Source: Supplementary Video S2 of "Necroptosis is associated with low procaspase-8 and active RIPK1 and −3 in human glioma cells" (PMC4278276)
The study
The authors treat cultured U118 (U-118 MG) human glioblastoma cells with edelfosine, a synthetic ether phospholipid studied as an antitumor drug, and examine how the cells respond, using viability assays, flow cytometry, immunoblots, inhibitors and microscopy.

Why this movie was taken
It is part of the basic description of the cells' response to the drug; a companion movie (Video S1) shows untreated control cells. Recording started immediately after addition of 10 µM edelfosine to cells in complete DMEM with 10% heat-inactivated serum, kept at 37°C and 5% CO2. It is a single panel of transmitted light (the paper calls it phase contrast), 10x magnification, with no fluorescent marker or dye; grey levels show only cell shape and texture. One frame was taken every 10 min for about 9 h; the printed clock reads hours:minutes, from 00:00 to 08:50. No scale bar is visible. The file was matched to Video S2 by file order and frame content, as it carries no treatment label.

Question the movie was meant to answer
Does the appearance of U118 cells change over the hours after edelfosine is added, and if so, how and when?

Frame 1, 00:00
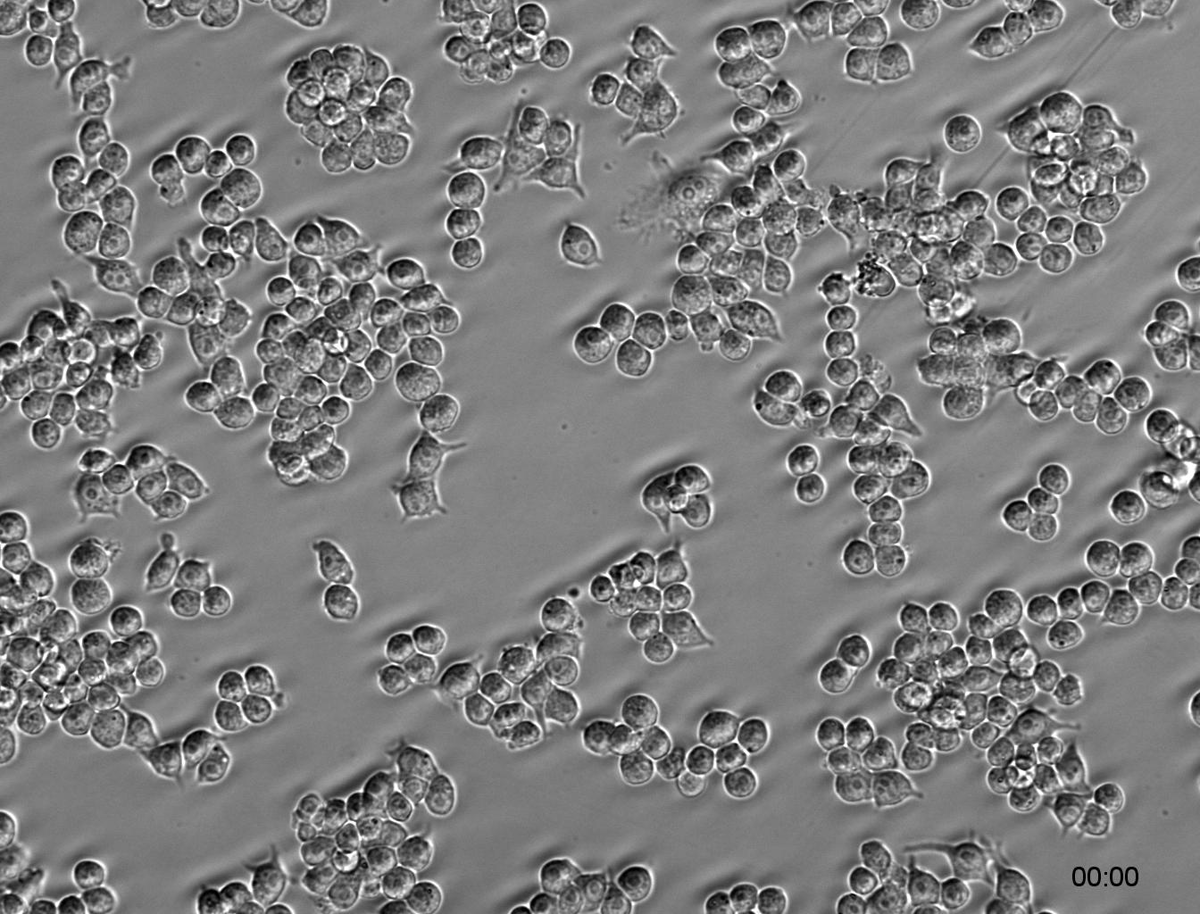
These U118 glioblastoma cells are at the start of their exposure to edelfosine, so this frame is best read as the baseline. Glioma cells of this type usually hold themselves flat and elongated on the dish through integrin adhesions and actin. Here most are rounded, smooth-edged and joined in chains or piled clusters, while only a minority have pulled out into pointed or polygonal shapes with short processes. The untreated companion culture looks the same at its own 00:00, so rounded growth in clusters is this culture's weakly attached starting state, not yet a drug effect.

Most cells look intact, with a sharp boundary, granular cytoplasm and, in some, a visible nucleus. One broad, flat cell is the best spread of all: its ragged fringe is a set of thin adhesive protrusions around a clear nucleus and nucleolus. A few cells are already abnormal, including one in a large cluster that carries a crust of dark granules or blebs, and such background damage must not be credited to the drug.

Edelfosine is known from other work to insert into membranes, disturb cholesterol-rich domains and phospholipid synthesis, and stress the ER and mitochondria; depending on the cell type it leads to apoptosis or to necrosis (PMC8161315). The coming hours will test whether cells keep spreading and dividing, shrink and bleb as in apoptosis, swell and rupture as in necrosis, or fill with vacuoles.

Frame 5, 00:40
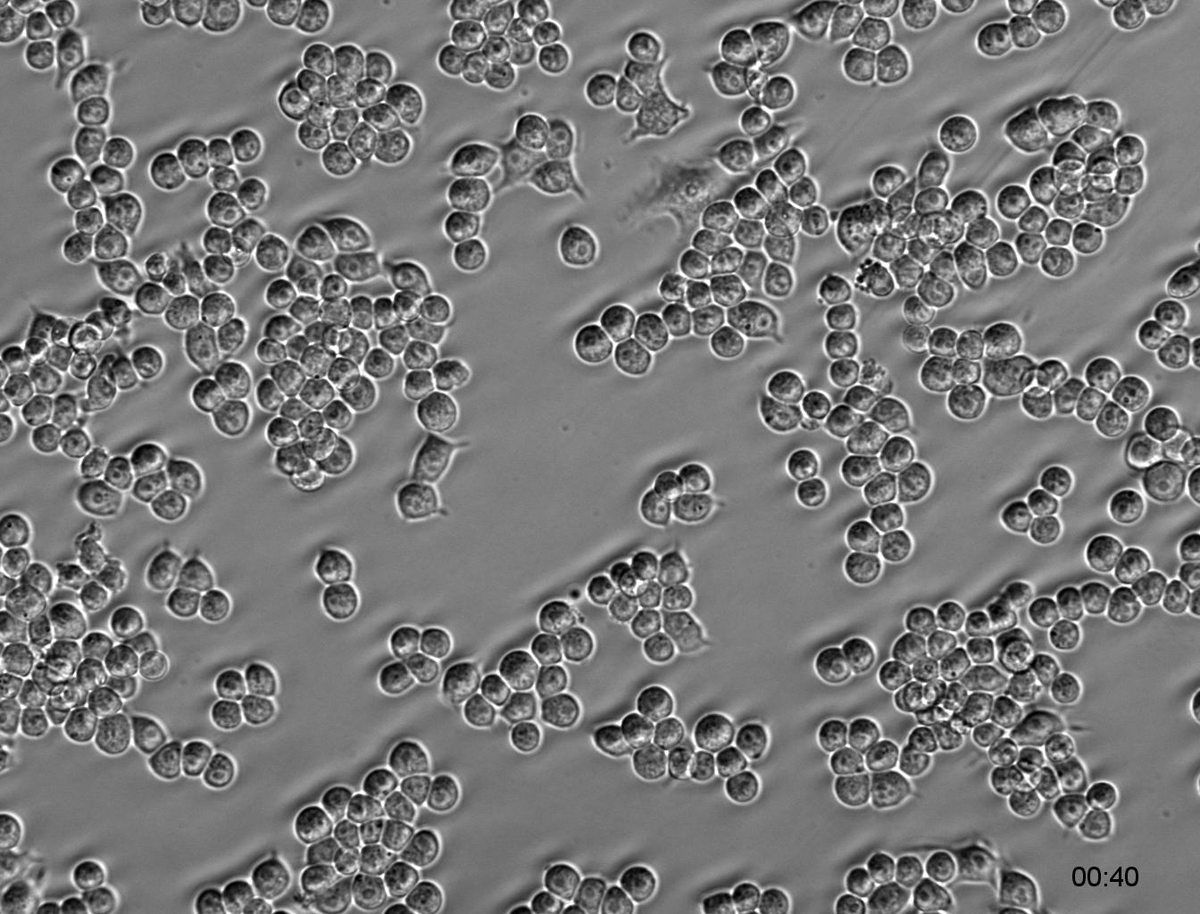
The U118 cells are pulling in their protrusions and rounding up, the opposite of spreading. A paired cell with a pointed end is round by 00:10, a solitary teardrop cell loses its tip by 00:40, and several clusters with spiky margins become smooth-edged. A minority still hold short processes, so the retraction is incomplete.

Retraction this fast probably reflects weakened adhesion and reorganised actin, perhaps because edelfosine is disturbing the plasma membrane. In the untreated culture, pointed cells persist over the same 40 minutes and one spindle-shaped pair even lengthens, so general warming on the stage is an unlikely cause; the disturbance of adding the drug is harder to exclude.

Some cells stacked on clusters also settle beside their neighbours, so the groups become flatter and more cobbled. The broad flat cell looks fainter, but its nucleus and nucleolus can still be made out and its outline is spread, so a small focus change explains this better than damage. Most others keep sharp borders and granular cytoplasm, with no widespread blebbing, swelling or vacuoles: a change of shape, not yet death.

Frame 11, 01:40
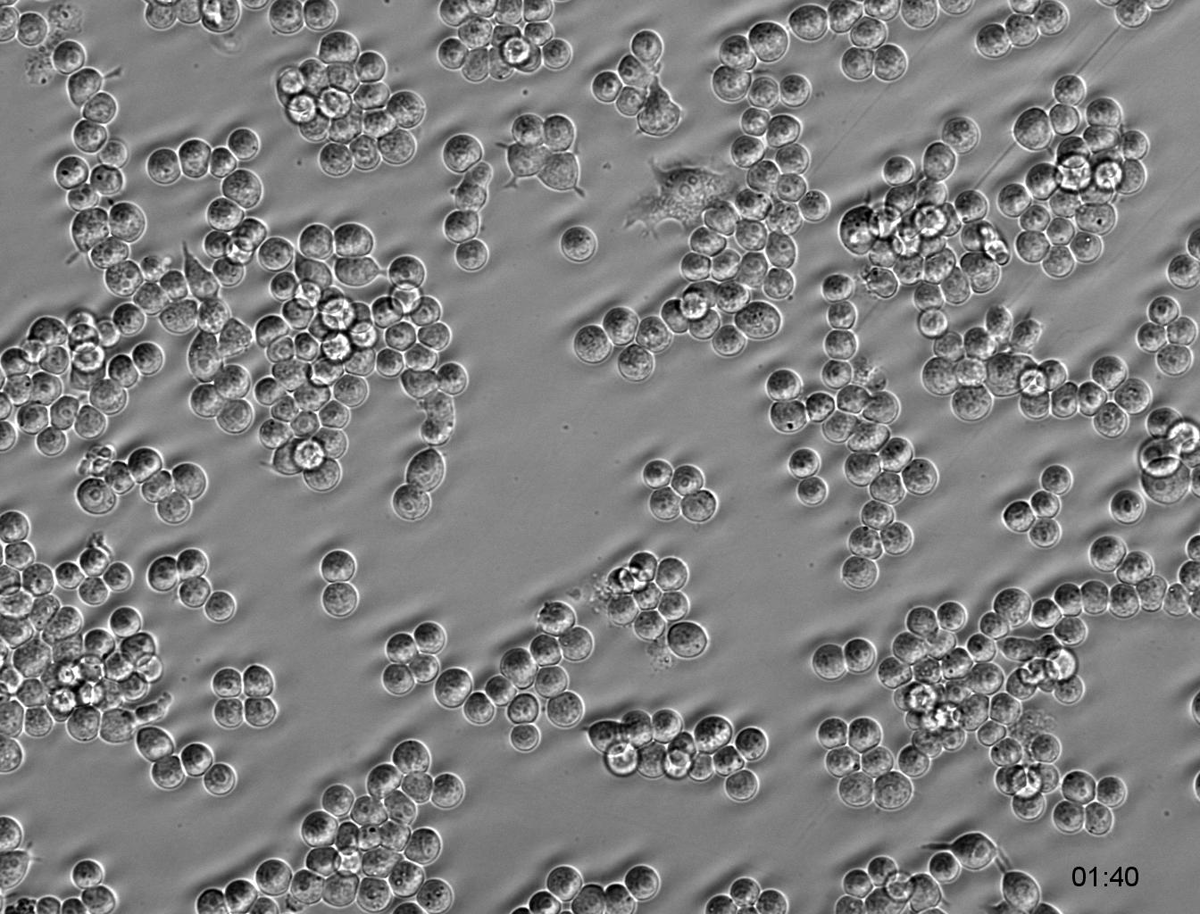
The U118 cells have begun to rupture while many are still retracting. In the upper-left corner, a cell sharp-edged at 01:10 is a granular ghost of about the same size by 01:20, and a neighbour follows by 01:30 with its nuclear remnant still visible. Both lose their boundary within one 10-minute step without shrinking first, which points to a failing plasma membrane.

Retraction continues around them. The tapered cell below the large cluster draws in its foot and becomes oval by about 01:20, and most spikes shorten or disappear, as expected if adhesions and actin support are failing. It is not complete: the broad flat cell stays spread with a clear nucleus, and a few pointed or tailed cells remain. From about 01:00, more cells ride up on the crowded clusters as highly refractile spheres, probably displaced by rounding, poorly anchored neighbours; their brightness reflects height above focus and does not show death.

Many cells still in the layer look paler, with a clearer nucleus. They may be taking up water or losing cytoplasmic content through a stressed membrane, though a focus shift could contribute. One small cell in a left-hand chain erupts into blebs at 01:00 and is still a cluster of blebs at 01:40, so apoptosis-like blebbing also occurs in at least one cell.

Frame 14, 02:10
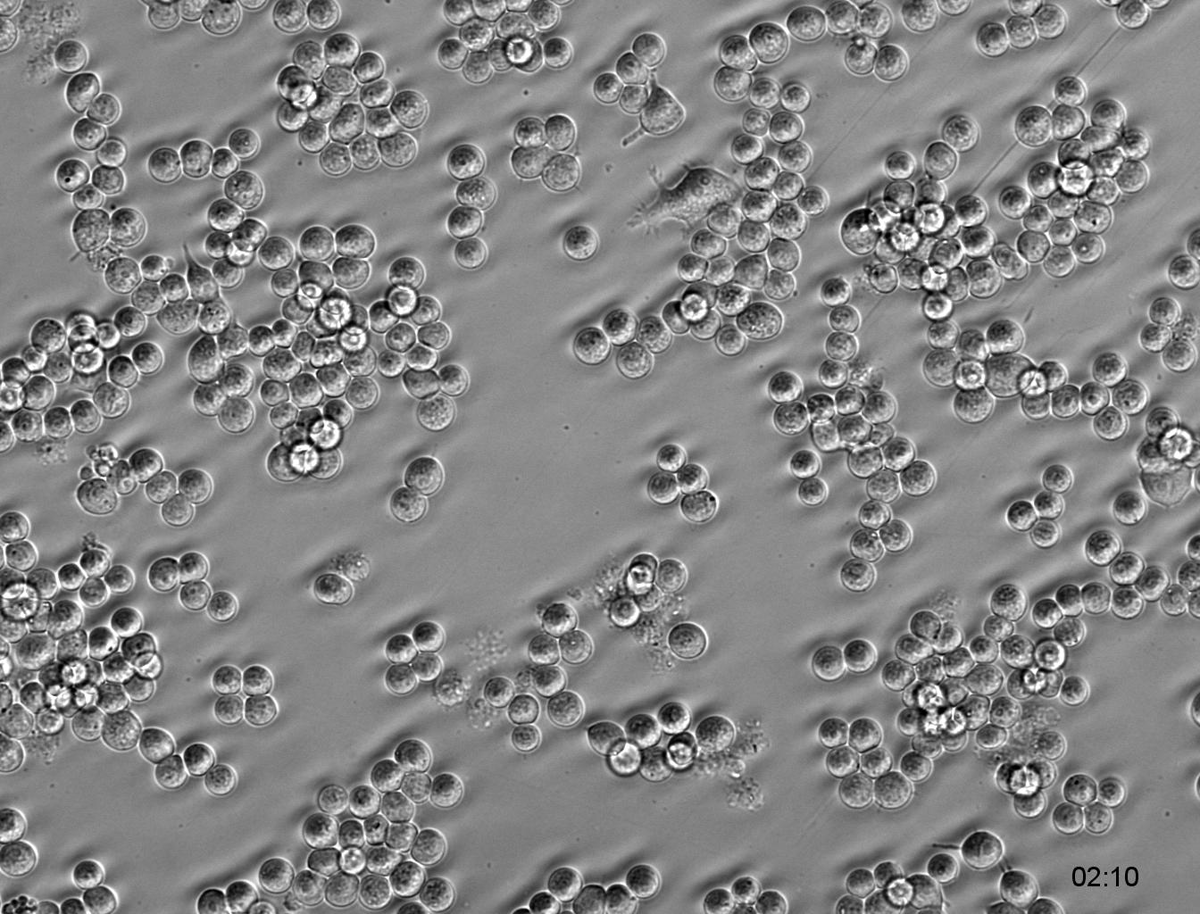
Rupture is spreading from the first few U118 cells to scattered sites across the culture: cells lose their boundary and collapse into loose granular remains. In an isolated pair, both cells are sharp-edged at 01:40. By 01:50 the upper one is a pale, granular ghost of about the same size, and by 02:00 it is shapeless residue beside a still-intact partner. Similar ghosts appear at the end of the lower cluster and in the chain beside it.

Losing the edge within one 10-minute step, without prior shrinkage or packaging into compact blebs, again points to plasma membrane rupture and a necrotic type of death. Edelfosine may be destabilising the membrane directly or triggering a regulated necrotic programme; shape cannot tell these apart. Neighbours fail at different times, so cells probably differ in drug uptake or tolerance.

The cluster of blebs at left persists, so apoptosis-like fragmentation may occur in a few cells. Most cells remain intact and more of the spiky ones round up. The broad flat cell keeps its processes, but its body begins to thicken and draw inward by 02:10.

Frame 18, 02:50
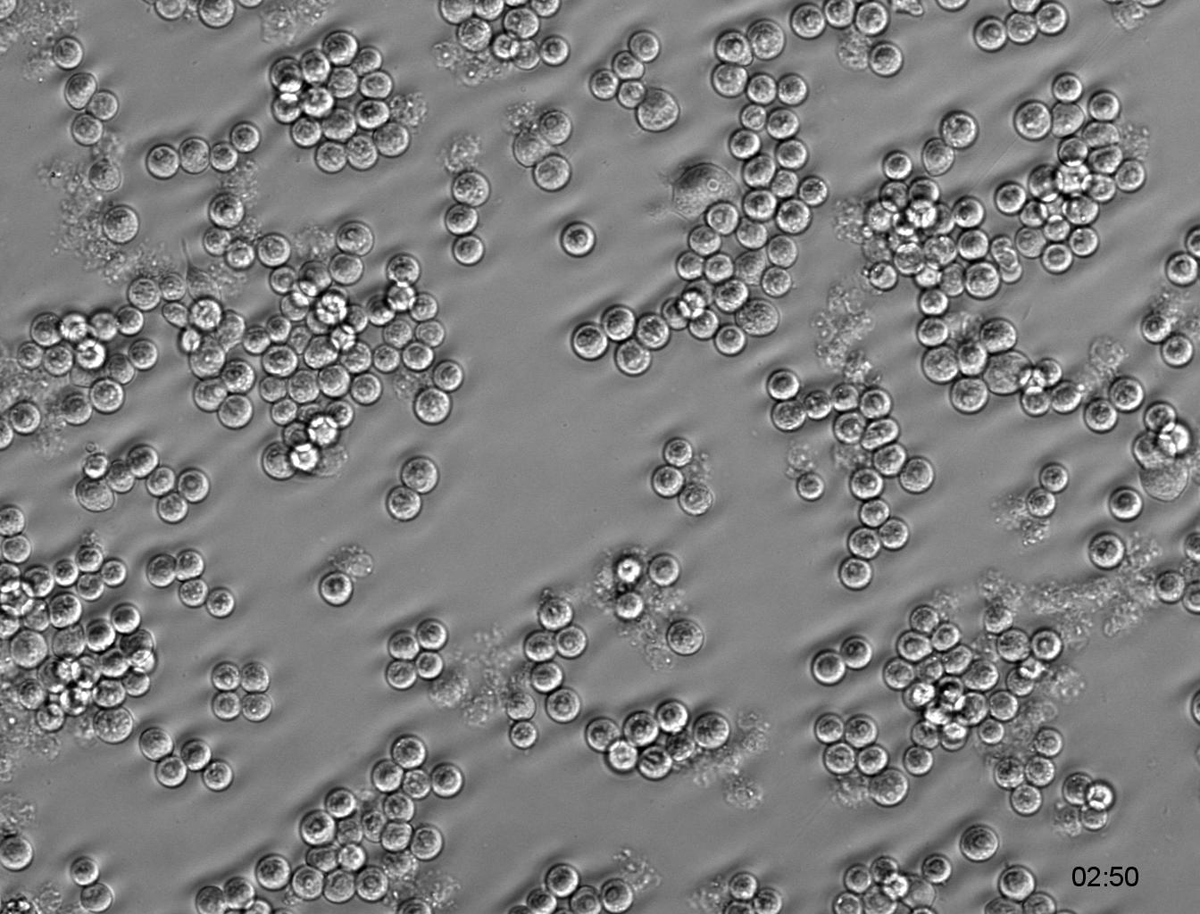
Lysis is now accelerating through the U118 culture, and whole stretches of chains are being lost. The vertical chain of four at right is intact at 02:20, loses its middle cells by 02:30 and is only granular residue by 02:50. Most of the chain above the lower-right cluster likewise becomes a band of remains. Each rupture still fits within about one 10-minute step, without visible shrinkage or packaging into compact bodies beforehand, so the case for necrotic membrane failure strengthens.

Some neighbours fail in succession: a group of four loses one cell by 02:20 and another by 02:40. Released contents might harm adjacent cells, but shared local conditions or similar tolerance would give the same pattern, and an isolated quartet remains whole. The scattered timing suggests that each cell crosses its own damage threshold.

The cluster of blebs at left gives way to a single compact body by 02:40 and a nearly round cell by 02:50. Its blebs probably retracted or fused, so this was not the breakup of an apoptotic cell.

The broad flat cell contracts into a dome with a visible nucleus between 02:10 and 02:40 while spiky processes still tether one side, so even strongly spread cells are pulling in. At 02:50 the focus lies higher, which gives survivors dark rims and hides processes near the dish, so their loss cannot be judged there.

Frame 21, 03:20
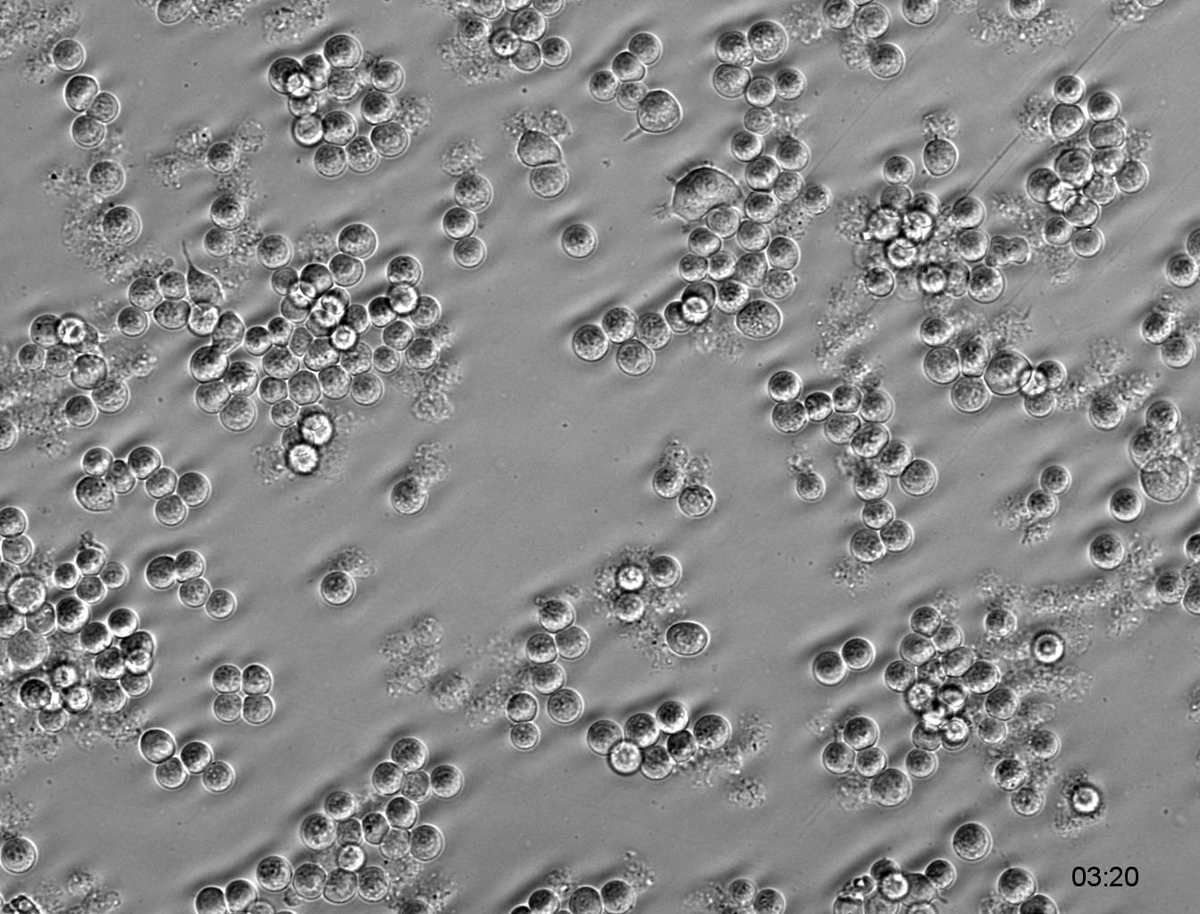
The U118 culture is now losing cells at its fastest pace so far, roughly a dozen every 10 minutes across the field and more than twice the rate before 02:40, although within each group they still go one or two at a time. In a quartet beside older remains, all four cells are whole at 03:00, the lower two are gone by 03:10 and the rest by 03:20. Most of the upper-left chain becomes granular residue by 03:00, and an isolated pair loses its upper cell by 03:10. No compact blebs precede these failures, so membrane breakdown of a necrotic type still fits best.

The quartet could suggest damage passing from dead neighbours, but the pair had no obvious debris around it, and the quartet standing alone is still intact. Cell-to-cell differences in tolerance are therefore probably enough.

Focus again lies nearer the dish and shows short spikes around the broad cell, a long process near the left cluster and a tail on another large cell. Some survivors still hold adhesive processes, so detachment and lysis probably need not advance together.

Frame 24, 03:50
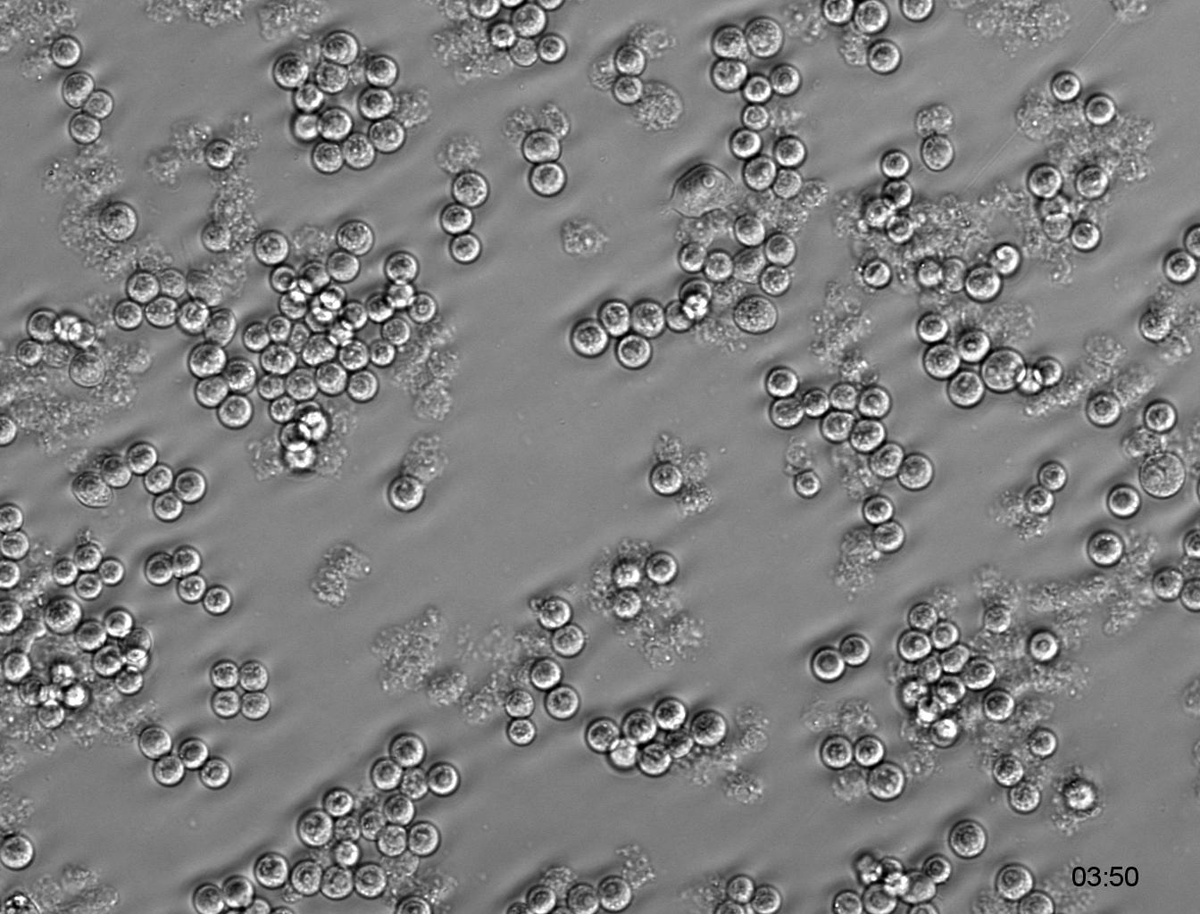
The U118 cells continue to die by rupture, and physical contact with a dying neighbour is evidently not required. The solitary cell in the upper middle, well away from others and from debris, is whole at 03:30 and a granular ghost by 03:40. An oval cell below the centre stays sharp-edged until 03:40 and is residue by 03:50. Each probably reaches its own limit of membrane damage, although soluble factors in the shared medium remain possible. The upper-right cluster shows the same process at higher density, thinning to a few survivors amid debris, while the isolated quartet is still intact.

The large tailed cell links retraction with lysis: its tail is gone by 03:30, its body pales by 03:40, and by 03:50 it is a granular ghost of similar size. It does not shrink or bud into compact bodies, again favouring necrotic permeabilisation. The left-hand cell that had blebbed and then smoothed is also gone by 03:30, leaving only granular remains, so an apoptosis-like phase did not spare it from rupture. The broad cell is now pale with a clear nucleus and may be failing, but a focus shift, which also darkens survivors' rims, leaves this uncertain.

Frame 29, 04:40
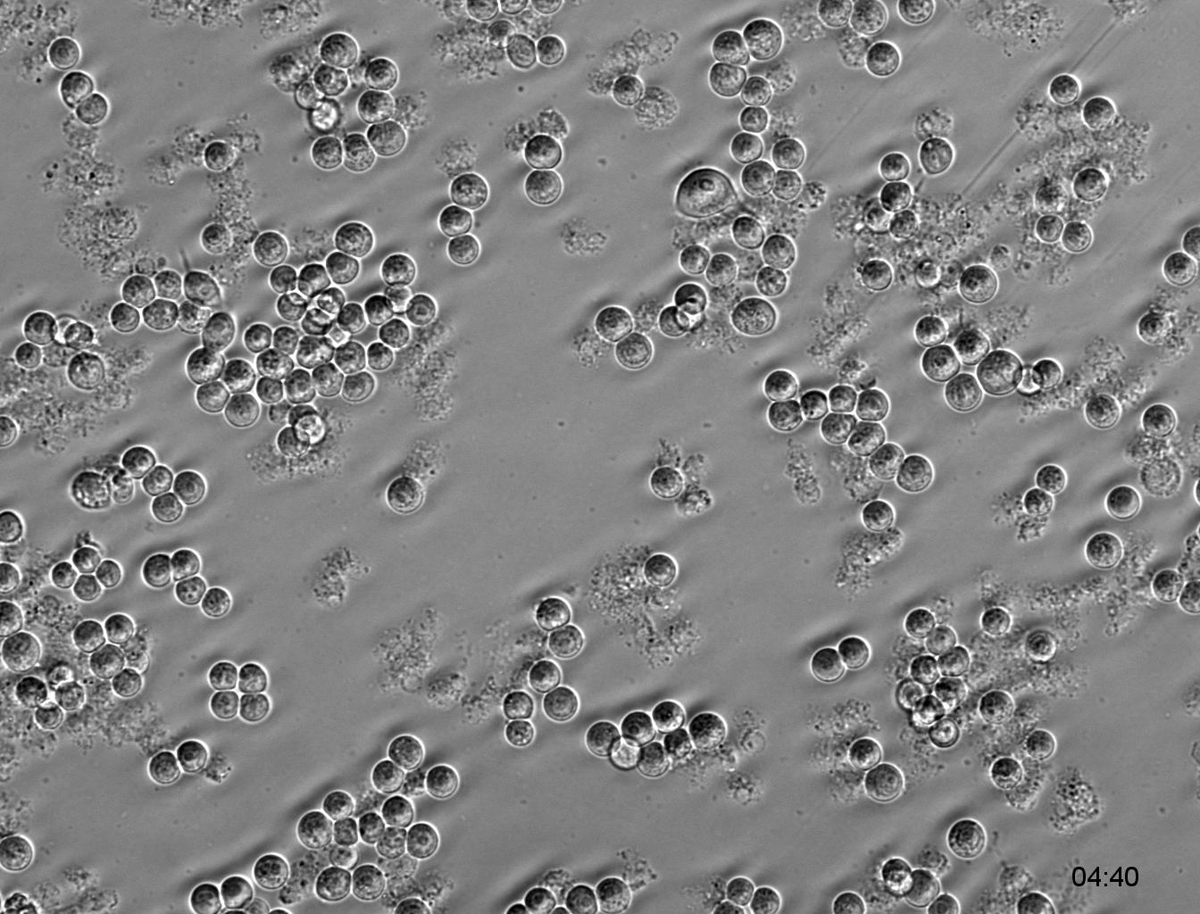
The U118 cells keep dying by rupture, and large cells that looked intact are now among the losses. In the lower-left cluster a big round cell is whole at 04:20 and a patch of granules by 04:30. The largest cell at right fades to a pale ghost that keeps its size, which fits a membrane that has become permeable without shrinkage. A few cells also disappear from small groups with little residue beneath them, so some probably detach and drift away.

One pair left of centre dies more slowly. One cell fills with bright, vacuole-like spots between 04:20 and 04:40, while its neighbour shrinks to a lobed remnant. Vacuolation from stressed membrane compartments and a minority apoptosis-like death are both possible here.

The isolated quartet remains whole, so tolerance still varies widely. My suspicion that the broad cell was failing looks wrong: it has rounded into a sharp-edged dome with a visible nucleus. The darker cytoplasm and brighter rims of the survivors come from refocusing.

